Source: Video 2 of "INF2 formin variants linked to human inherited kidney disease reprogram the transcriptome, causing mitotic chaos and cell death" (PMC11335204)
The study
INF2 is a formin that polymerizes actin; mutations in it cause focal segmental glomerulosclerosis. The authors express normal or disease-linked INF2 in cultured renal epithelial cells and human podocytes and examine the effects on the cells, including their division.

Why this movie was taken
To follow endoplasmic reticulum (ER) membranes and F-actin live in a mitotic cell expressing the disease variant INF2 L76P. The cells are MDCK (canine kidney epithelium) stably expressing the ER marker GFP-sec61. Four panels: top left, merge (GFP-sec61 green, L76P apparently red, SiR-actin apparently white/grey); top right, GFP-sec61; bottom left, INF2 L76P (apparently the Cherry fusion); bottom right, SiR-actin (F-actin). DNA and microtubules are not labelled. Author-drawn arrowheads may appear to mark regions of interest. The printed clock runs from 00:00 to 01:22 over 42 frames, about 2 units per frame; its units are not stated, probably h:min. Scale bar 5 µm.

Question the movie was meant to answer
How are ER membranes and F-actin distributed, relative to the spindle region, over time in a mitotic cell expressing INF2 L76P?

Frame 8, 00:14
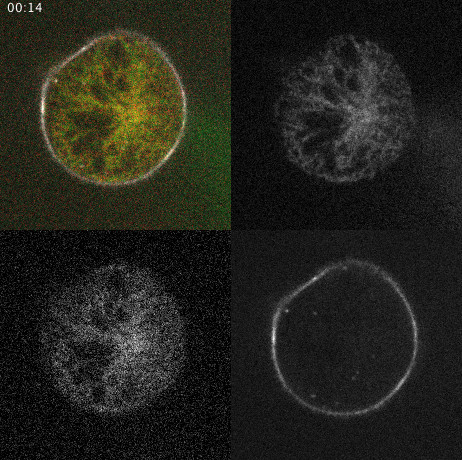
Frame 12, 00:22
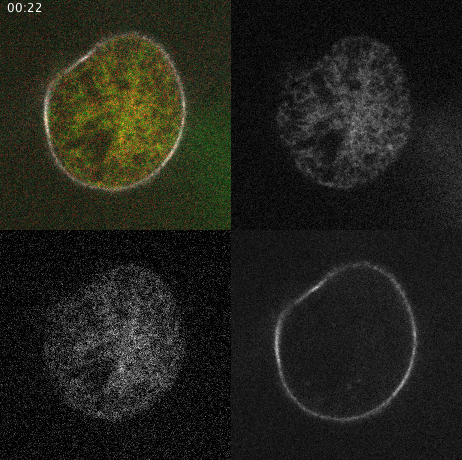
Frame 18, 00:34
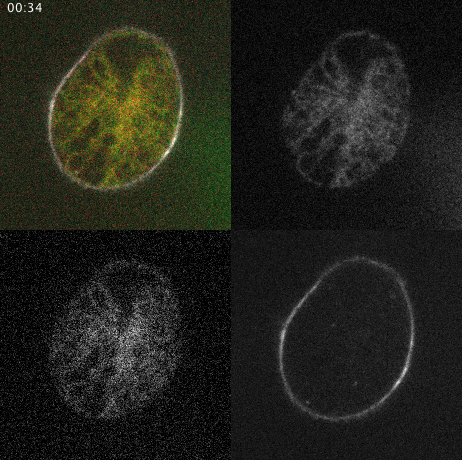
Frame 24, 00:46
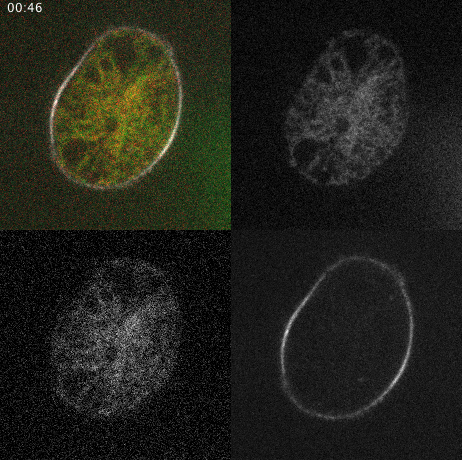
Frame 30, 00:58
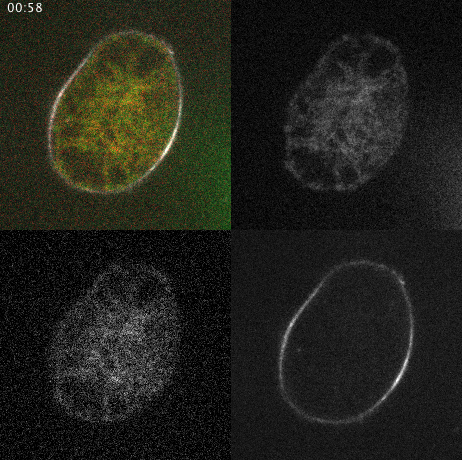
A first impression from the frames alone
Radial ER order forms, dissolves into a meshwork and reforms without mitotic progression. Frames: GFP-sec61 strands converge on one dense focus at about 00:14-00:18. They become a tangled meshwork by 00:22, then regain long oriented strands by 00:34-00:36 and a spoke-like layout at about 00:50-00:56. Established: mitotic ER can align along astral microtubules. Inference: a microtubule-organising centre may be assembling and failing repeatedly, or a spindle may be rocking through the plane. Repeated collapse in a cell that does not divide is not described in the background and would reveal instability that fixed-cell pole counts miss.

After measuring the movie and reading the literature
ER fills spindle as dark zones move outward
In one kidney cell stuck in division, the internal membrane network fills the middle of the cell over about 40 minutes while membrane-free zones end up near the edge; its spoke pattern weakens briefly and partly, but there is no evidence that it repeatedly collapses and rebuilds.

Two things limit everything below: this is one cell in one plane, and the tests that would name a cause (tubulin or centrosome label, z-stacks, wild-type ER movie) cannot be run. The test for a repeating cycle was run and found none (p=0.43, low power).

The first reader saw ER strands converge, tangle and re-form in a mitotic L76P cell. Part is real. At 00:14-00:18 strands point at a dense off-centre ER focus; at 00:20-00:24 they are less ordered; by 00:34-00:38 they are oriented again. The orientation index is 0.34, 0.17 and 0.29, a change above noise, and the L76P channel follows the overall course (r=0.79).

This is one partial dip, not collapse and rebuilding. On the left, where the spokes are, the index goes 0.42, 0.35, 0.41; most of the loss is on the right, which is also noisier. The main dark zones keep their angles throughout. At 00:50-00:56 there is no restored aster: the index is 0.07 and later negative. The apparent spokes are short strands between dark zones near the cortex.

The stronger change is directional. Dark zones move from relative radius 0.50 to 0.72; the rise appears in all 12 analysis settings, mostly before frame 21. In Video 1, one measured cell also fills its core with ER (0.22 to about 1.3 of cell mean), but its dark zones move outward less and then stay level. DNA occupies only 24-60% of the dark area there, so in our cell the dark zones are probably a mixture of chromosomes and spindle space; that is inference. The shrinking section area means a plane or shape change may contribute.

The paper already reports that ER, but not F-actin, invades the spindle space as multipolar spindles develop, in about 68% of R218Q against 19% of wild-type cells. Severe cells take about 240 min in mitosis, so no division in 82 min is expected. No figure opened plots radial order or dark-zone position. ER focusing along microtubules, ER around misaligned chromosomes and pole coalescence are known elsewhere.

What remains is one partial dip that a tilting aster, changing plane or moving pole could give. A repeatedly failing organising centre is neither required nor supported.

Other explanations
1. A persistent aster or poles tilting, or a changing plane: about 45% as a contributor to the dip (compatible with the main explanation). For: one-sided loss, core shifts, section area falls about 15%. Against: smooth correlation, no focus step. Needs z-stacks; cannot be run. A plane change could also contribute to the outward dark-zone shift.
2. An organising centre repeatedly assembling and failing: about 6%. For: dip and recovery in two channels; surplus poles in R218Q. Against: one dip only, no periodicity, left spokes persist, 00:50-00:56 not a focused aster. Needs tubulin or gamma-tubulin; cannot be run.
3. Pole movement, coalescence or splitting: about 20% as a contributor. For: 3-4 poles common in R218Q. Against: no pole marker here.
4. Noise or bleaching alone: about 5% for the dip. Against: noise SD 0.01-0.04, agreement with L76P. Agreement is weaker evidence if green bleeds into the Cherry channel, which cannot be excluded.
5. Early dying cell with ER leaving the cortex: about 10%. For: edge ER falls; many cells die in division. Against: no blebbing or detachment seen.

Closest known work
Nearest: PMC11335204 (opened, passages plus figures): the same movie, same ER invasion. What is left beyond it: a measured outward dark-zone shift in one cell and one partial dip in strand order; both descriptive.
PMC9066052 (opened, passages): spindle sits in an ER exclusion zone; misaligned chromosomes beyond it are ensheathed, delaying mitosis and raising micronuclei. Same ER-chromosome geometry; drug-induced, no INF2, no radial order over time in passages read.
PMC6713755 (opened, passages): ER focuses at centrosomes in fly spermatocytes along astral microtubules; colchicine blocks the early focusing. Same strand logic; no collapse and re-forming in passages read.
PMC2719800 (opened, passages): multipolar prometaphase poles proposed to coalesce in cancer cells; no ER.
PMC9671068, PMC6932760, PMC10690056: abstracts in search results only, not opened; ER-spindle relations in fly.

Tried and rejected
First radiality run: masks failed in frames 26, 29-31, 36-38, 42; replaced by actin-ring masks. Best-focus search hit its range edge late; a bright-core focus was used. Frame 3 partly masked (arrowhead) or omitted for sec61. Rotation test found 0 degrees every step, but whole-cell asymmetry makes it weak for small rotations. Video 1 radiality rejected because cells merged; the later watershed still varies in area (13014-20937 px) and was used only for core ER, dark zones and DNA. Simple statement 'dark zones are chromosomes' tested and narrowed: DNA covers 24-60% of dark area. Comparison windows came from the first reader, so the dip is not a blind test.

